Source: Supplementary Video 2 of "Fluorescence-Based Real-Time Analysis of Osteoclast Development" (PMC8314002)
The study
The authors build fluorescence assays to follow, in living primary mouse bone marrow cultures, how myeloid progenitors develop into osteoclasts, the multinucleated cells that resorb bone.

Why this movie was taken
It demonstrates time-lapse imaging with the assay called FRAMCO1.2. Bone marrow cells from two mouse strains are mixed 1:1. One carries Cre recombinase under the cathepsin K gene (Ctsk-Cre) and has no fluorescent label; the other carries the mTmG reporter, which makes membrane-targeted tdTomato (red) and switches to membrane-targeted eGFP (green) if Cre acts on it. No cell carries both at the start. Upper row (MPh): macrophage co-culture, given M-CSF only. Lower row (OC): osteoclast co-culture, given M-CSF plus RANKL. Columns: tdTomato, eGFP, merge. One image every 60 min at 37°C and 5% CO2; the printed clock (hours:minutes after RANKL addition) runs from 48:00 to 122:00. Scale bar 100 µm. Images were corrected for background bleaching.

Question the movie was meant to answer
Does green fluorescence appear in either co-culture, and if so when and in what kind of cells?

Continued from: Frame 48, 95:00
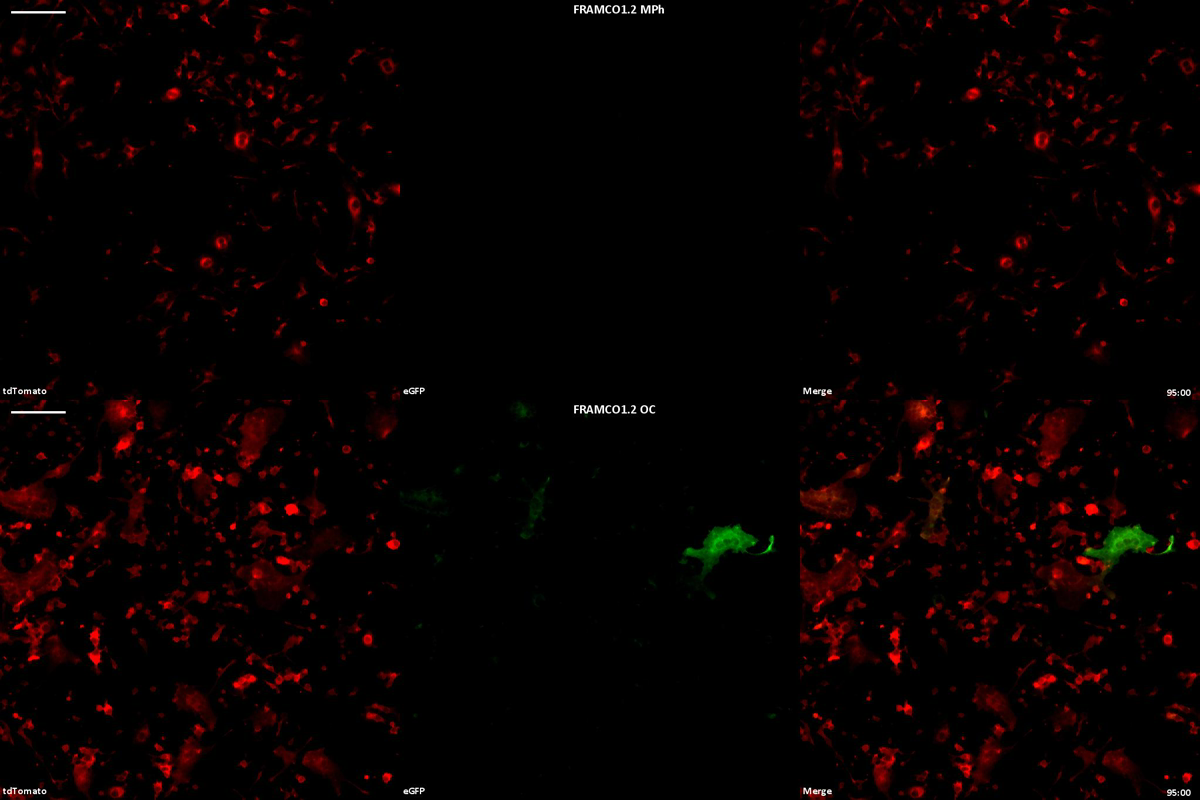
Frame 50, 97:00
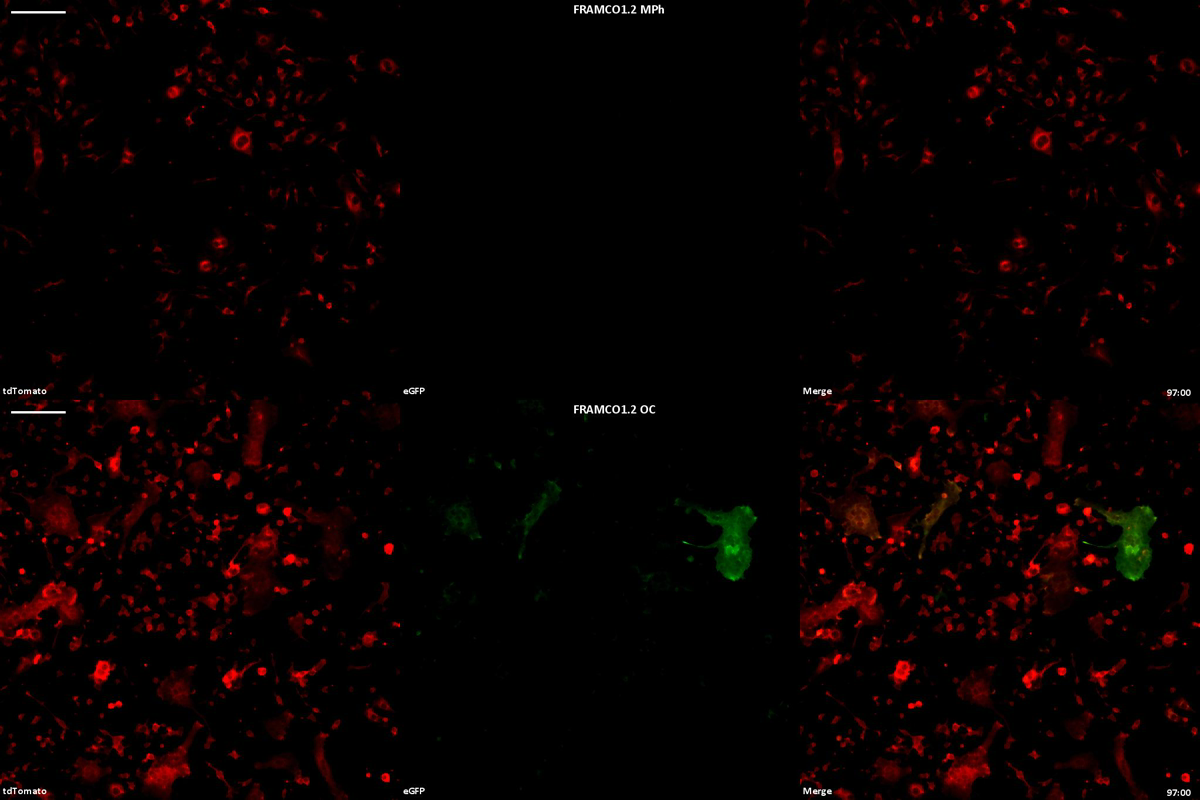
The second hybrid has probably fused with a small tdTomato cell, not with the broad, dim neighbour it was touching. The small, eGFP-negative cell comes close at 95 h and lies against the hybrid at 96 h; by 97 h it has no separate outline, and an arm carrying both labels and a rounded, label-poor profile, probably a nucleus, projects from the hybrid in its place. The hybrid's total tdTomato, steady until 94 h, has about doubled, though other overlapping cells may add a little. Meanwhile the hybrid draws in its curled tail and the processes that lay over the broad neighbour. That neighbour stays separate without clear eGFP, so touch alone was not enough there.

The third hybrid stretches out with a fine tail, still double-labelled. One product of the earlier split has contracted from a spread sheet into a compact body. Its eGFP nearly doubles between 95 and 97 h at about the same tdTomato brightness. Rounding up would concentrate both labels alike, so new synthesis in recombined nuclei is the better reading.

A large eGFP-negative cell has lengthened, with bright, ring-like profiles at one end. These may be precursors gathering for fusion or its own ruffled membrane.

M-CSF cells remain eGFP-negative.

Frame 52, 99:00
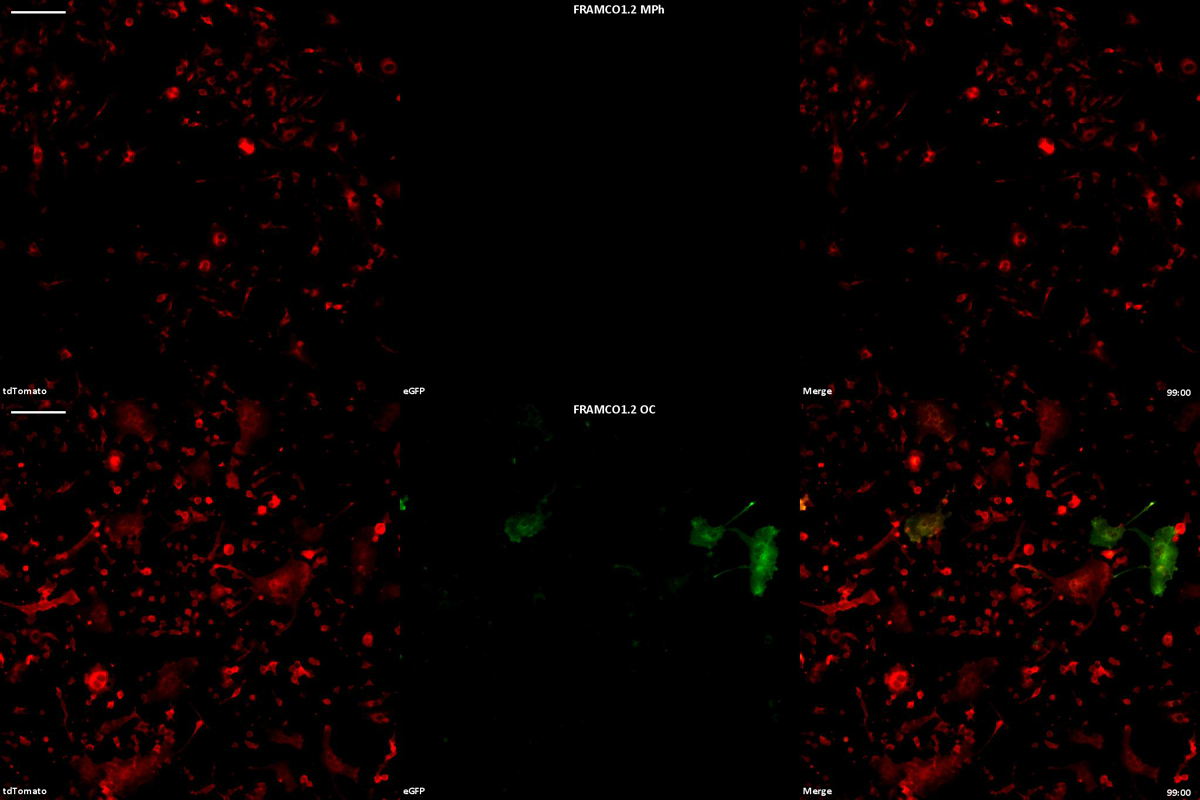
The second hybrid is splitting soon after taking in its small tdTomato partner. By 98 h the arm that stood where the partner joined has pinched out as a smaller lobe on a neck, and by 99 h the two bodies have drawn apart, still joined by a thin bridge, with the smaller one pulling its own bright-tipped tail. Both keep strong eGFP and some tdTomato, as expected if one mixed cytoplasm is being divided. The lobe contains a rounded, label-poor profile, probably a nucleus, though whether it came from the new partner is unknown. Such splitting along a thinning tube, sometimes followed by renewed fusion, is known in cultured osteoclasts (PMC3349023).

The double-labelled product that contracted by 97 h stretches a process toward the field's edge at 98 h and is gone by 99 h except for a bright double-labelled patch there. It probably crawled out; the third hybrid, which has rounded up, shows no tdTomato gain that would suggest it absorbed it.

Two adjoining broad tdTomato cells give way to one fan-shaped cell touched by a hybrid arm, possibly a fusion, with eGFP only borderline.

With M-CSF alone, a large cell rounds up and becomes bilobed, possibly dividing, without eGFP.

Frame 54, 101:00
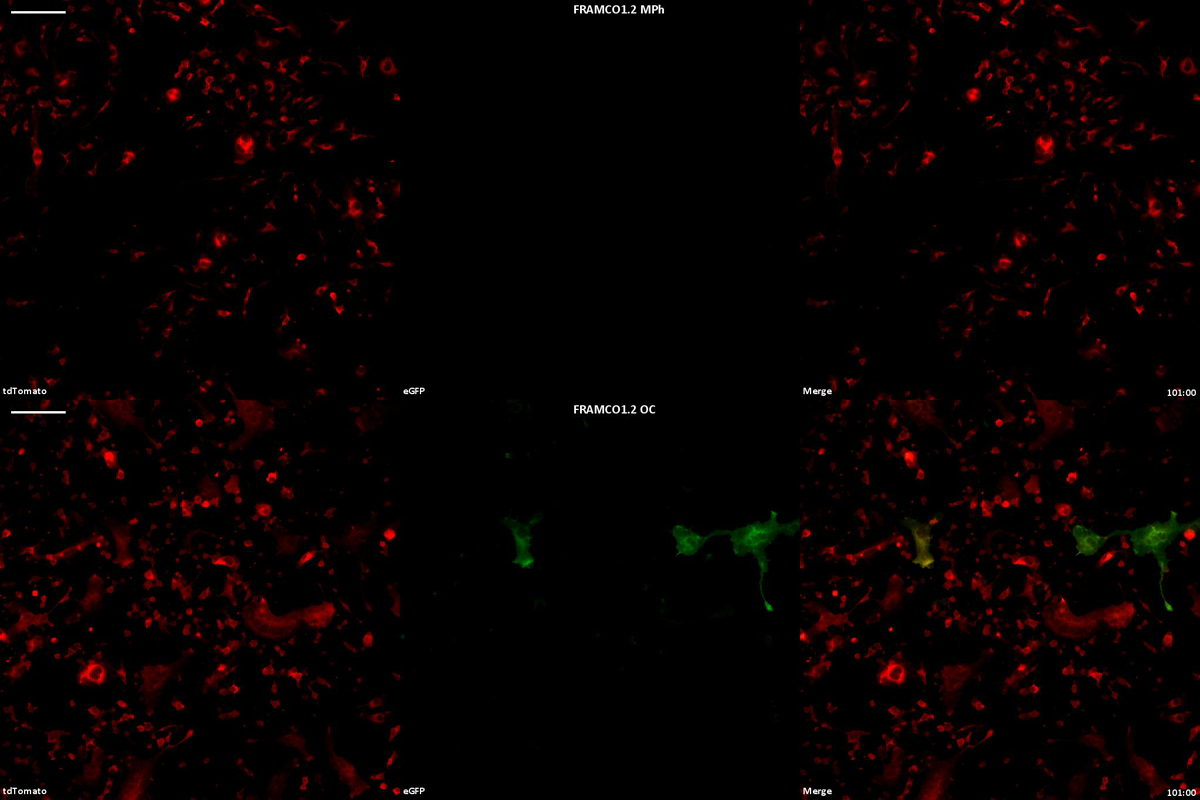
The second hybrid's two halves separate, then link up again, so the split I described at 99 h is not settled. At 100 h no bridge is visible between them, and the larger body draws out a long tail. By 101 h the larger body has spread, and an eGFP-positive arm joins it to the smaller one. This could be renewed fusion between cells that are both fusion-competent, simple contact, or a bridge that had become too thin to see; mixing cannot be followed because both carry the same label.

The third hybrid narrows into a waisted, double-labelled form, which probably concentrates its membrane label. The fan-shaped tdTomato cell loses contact with the hybrid's arm and elongates into one curved body about 160 µm long. It remains without clear eGFP, so that contact passed on no detectable reporter signal.

With M-CSF alone, the bilobed cell becomes heart-shaped but has not separated after two hours, which weakens my division reading; overlapping cells are possible. eGFP remains absent there.

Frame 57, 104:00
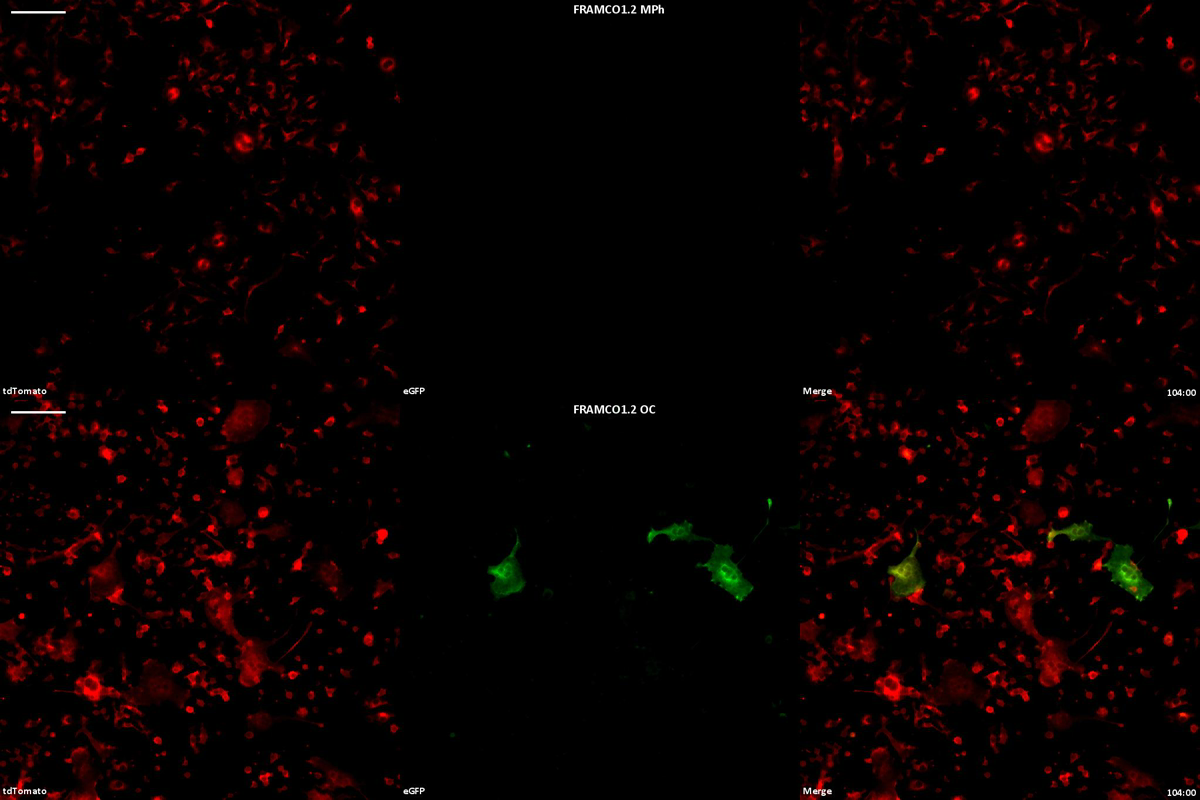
The second hybrid's two halves now behave as separate cells, so the link at 101 h was probably contact or a transient bridge, not lasting refusion. The larger half withdraws its long tail by 102 h, then crawls roughly 80 µm away, drawing out a new tail. By 104 h only a bulbous tip and a faint thread remain behind; whether they will be retracted or shed is unclear. The smaller half elongates and still reaches close to its sibling, its far, tdTomato-richer tip lying against compact tdTomato cells.

The third hybrid spreads from its waisted form. Summed over the whole cell, its eGFP about doubles between 101 and 104 h; the dimmer look at 103 h comes from a body about half as large again. tdTomato also looks brighter across this field at 104 h, but eGFP gains on tdTomato within the cell, which favours new synthesis.

The curved eGFP-negative cell draws into two lobes by 102 h that still appear connected, suggesting incomplete fusion or incipient fission.

With M-CSF alone, the heart-shaped cell rounds into one body, so no division has been completed; eGFP remains absent.

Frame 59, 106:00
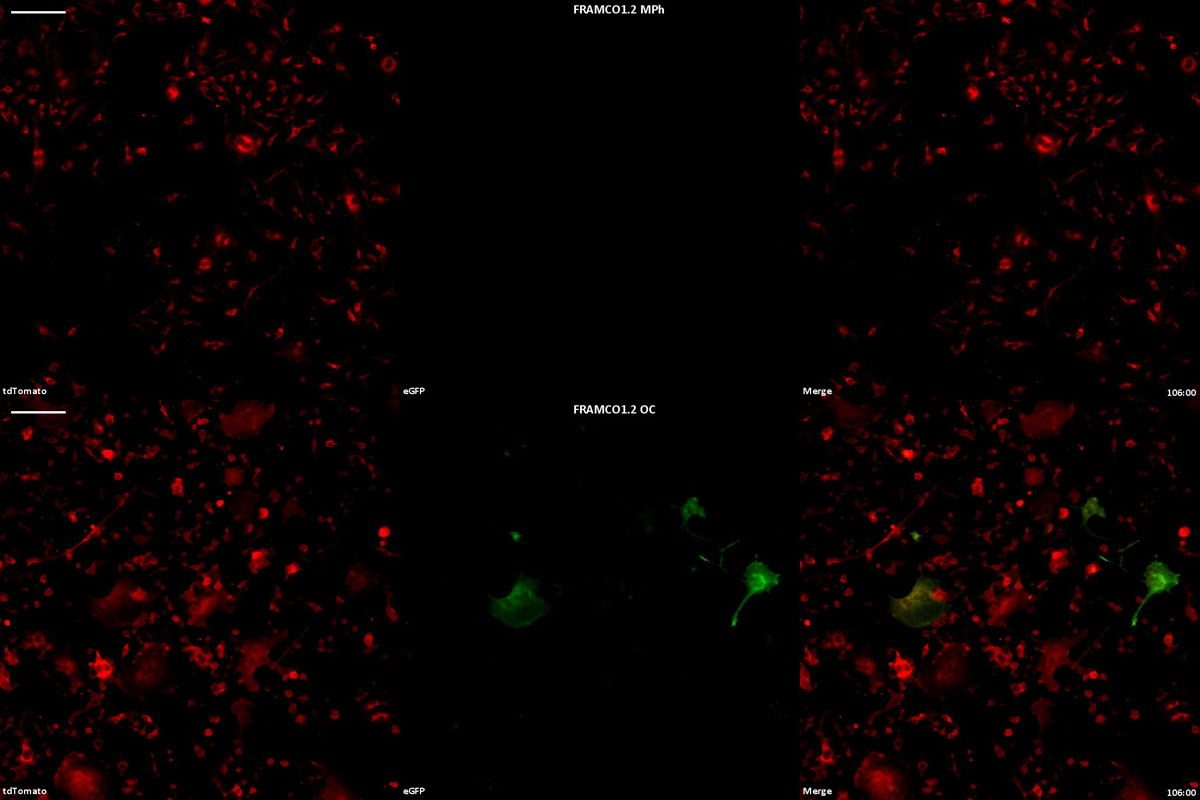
The hybrid osteoclasts are remodelling quickly and leaving pieces of themselves behind as they move. The third hybrid breaks from its upward arm by 105 h, leaving a small double-labelled fragment that still lies there at 106 h. It briefly extends a side process, then spreads into a crescent-shaped sheet about 120 µm across. Its eGFP thins as it flattens, but the total over the cell is mostly kept, so this is spreading rather than loss. A compact, tdTomato-rich cell at its margin stays distinct, showing contact without evident fusion.

The second hybrid's larger half reaches toward its sibling at 105 h, but by 106 h has pulled back and repolarised, leaving eGFP-positive strands between them. These probably mark torn adhesive processes. The smaller half also tears: by 105 h its arm tip lies as a double-labelled piece against a broad, dim, eGFP-negative tdTomato cell. By 106 h that piece is gone and faint eGFP has appeared in the dim cell, which has probably taken it up or fused with it. eGFP gained this way needs no recombination in the receiving cell. The smaller half contracts, trailing a curved tail.

The two-lobed eGFP-negative cell has come apart by 105 h and its halves remain separate, favouring fission or a fusion never completed. M-CSF cells still lack eGFP.

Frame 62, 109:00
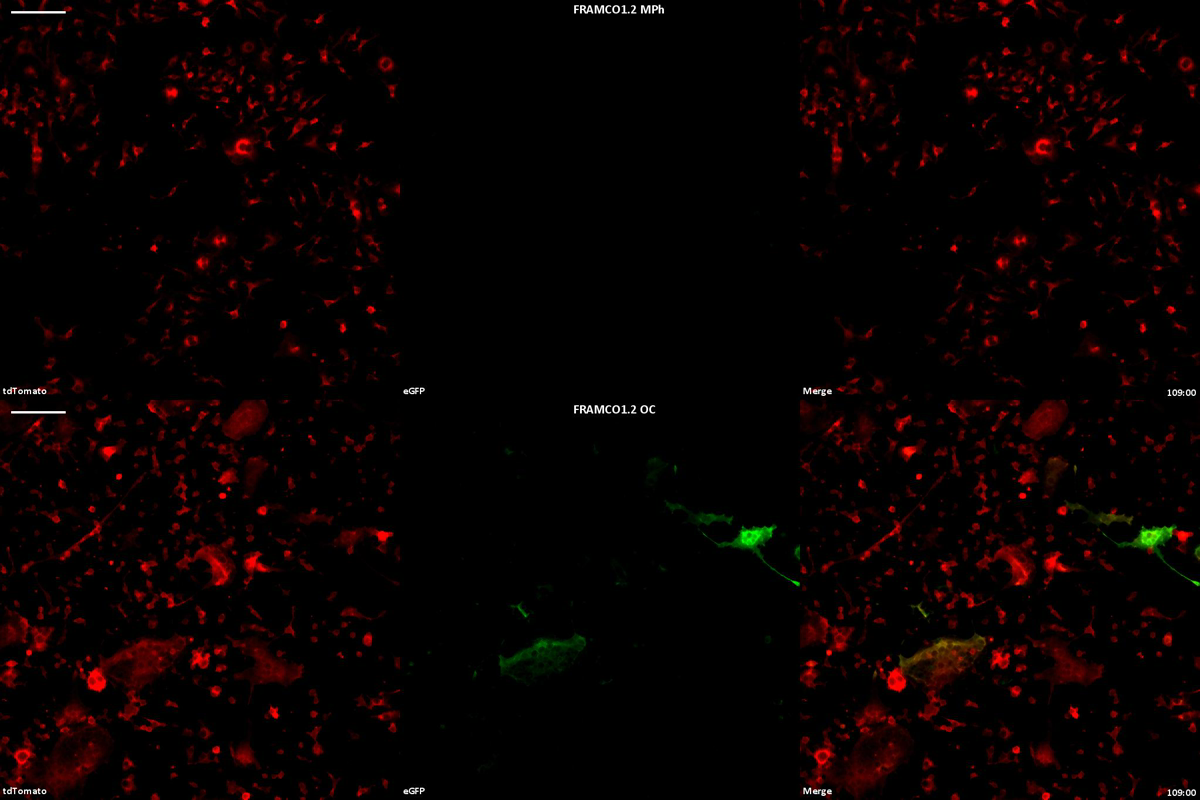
The third hybrid is probably fusing with a broad, dim, eGFP-negative tdTomato cell. At 107 h its crescent lies beside that cell, and by 108 h the two adjoin, with eGFP concentrated on the hybrid's side. By 109 h there is one body roughly 170 µm long, with no separate dim cell and clearly more total tdTomato than before. eGFP extends over most of it but is strongest along the hybrid's former edge, as expected if membranes are still mixing. Rounded, label-poor profiles are packed like a honeycomb through the body, probably many nuclei. Overlap remains possible, and the earlier merger that came apart warns against calling this lasting. The hybrid also leaves another double-labelled fragment behind as it moves.

The second hybrid's halves reapproach: the smaller stretches a long process toward its sibling, and by 109 h they nearly touch. The larger half looks brighter as it compacts, so concentration of membrane label may explain the gain. Nearby, the broad, dim cell that took up the shed piece still carries faint eGFP at 109 h. Received membrane explains this without recombination, though Cre may have come with it.

M-CSF cells remain eGFP-negative.

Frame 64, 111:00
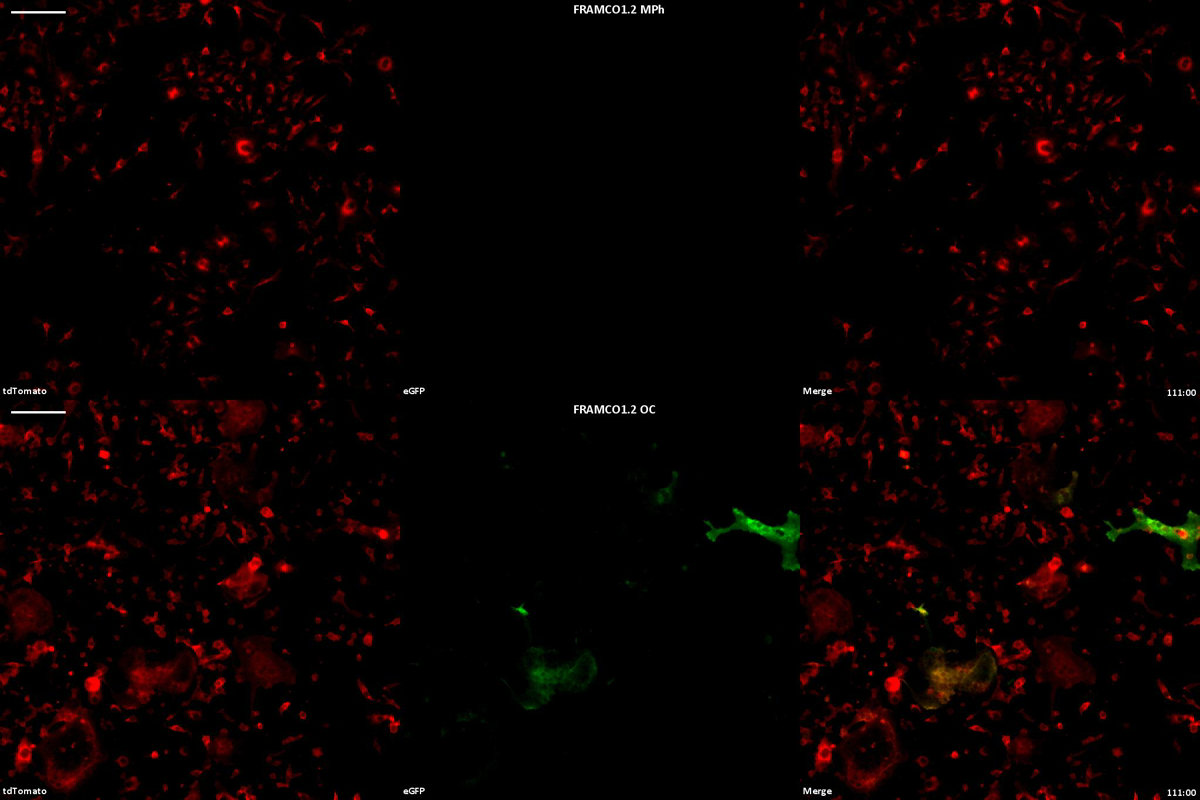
The third hybrid's merger is holding and its membranes are mixing, which strengthens the case for fusion with the dim cell. At 110 h it contracts into a single lobed body where eGFP and tdTomato largely coincide, instead of eGFP lining one edge. By 111 h it spreads thin, curved sheets on opposite sides while the centre stays denser. A fine process reaches from it toward the fragment it left, which may mean that piece is still tethered.

The second hybrid's halves did not reunite. The larger half spreads into a branched, strongly eGFP-positive sheet reaching the field's edge. The smaller turns away, compacts and abuts the broad, dim cell that took up its shed piece. That cell's eGFP fades but stays just detectable as it flattens, as expected of received membrane that is not renewed, though thinning alone could also dim it.

A curved tdTomato cell meets a compact, bright one and becomes one broad body with a bright knob, possibly early fusion without eGFP. A very large tdTomato cell, over 100 µm across, thins in its centre so that its label lies mostly in a ring. M-CSF cells remain eGFP-negative.

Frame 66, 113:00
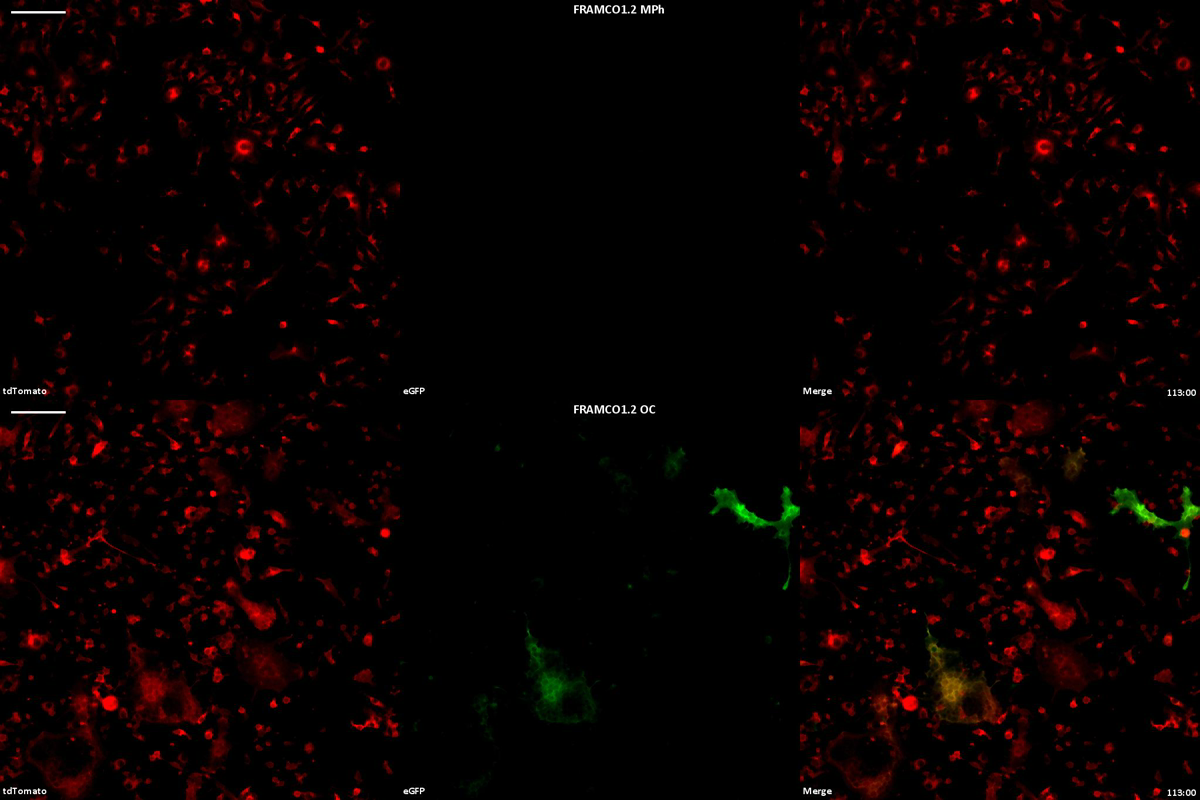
The third hybrid keeps its merged form and takes back the fragment it had left, so that piece was still tethered rather than shed. By 112 h the fine process has thickened into an arm running to the fragment. By 113 h the bright knob is gone and the body tapers to a point along the same path, probably through retraction of the tip and advance of the body. Both labels still coincide over most of it, but a tdTomato-richer lobe around a dark hollow now lies at the opposite end. This could be another partner joining or a folded, thinned sheet.

The very large, ring-shaped tdTomato cell carries faint eGFP, clearest in its upper arm, at 112 and 113 h, possibly a new hybrid. The second hybrid's smaller half broadens beside the dim cell, which still carries faint eGFP. It grows steadily richer in tdTomato while its eGFP holds, so the two may be exchanging membrane or partly fusing.

The larger half stretches a bulb-tipped tail. The knobbed tdTomato cell becomes one club-shaped, eGFP-negative body, supporting fusion without a reported switch. M-CSF cells remain eGFP-negative.

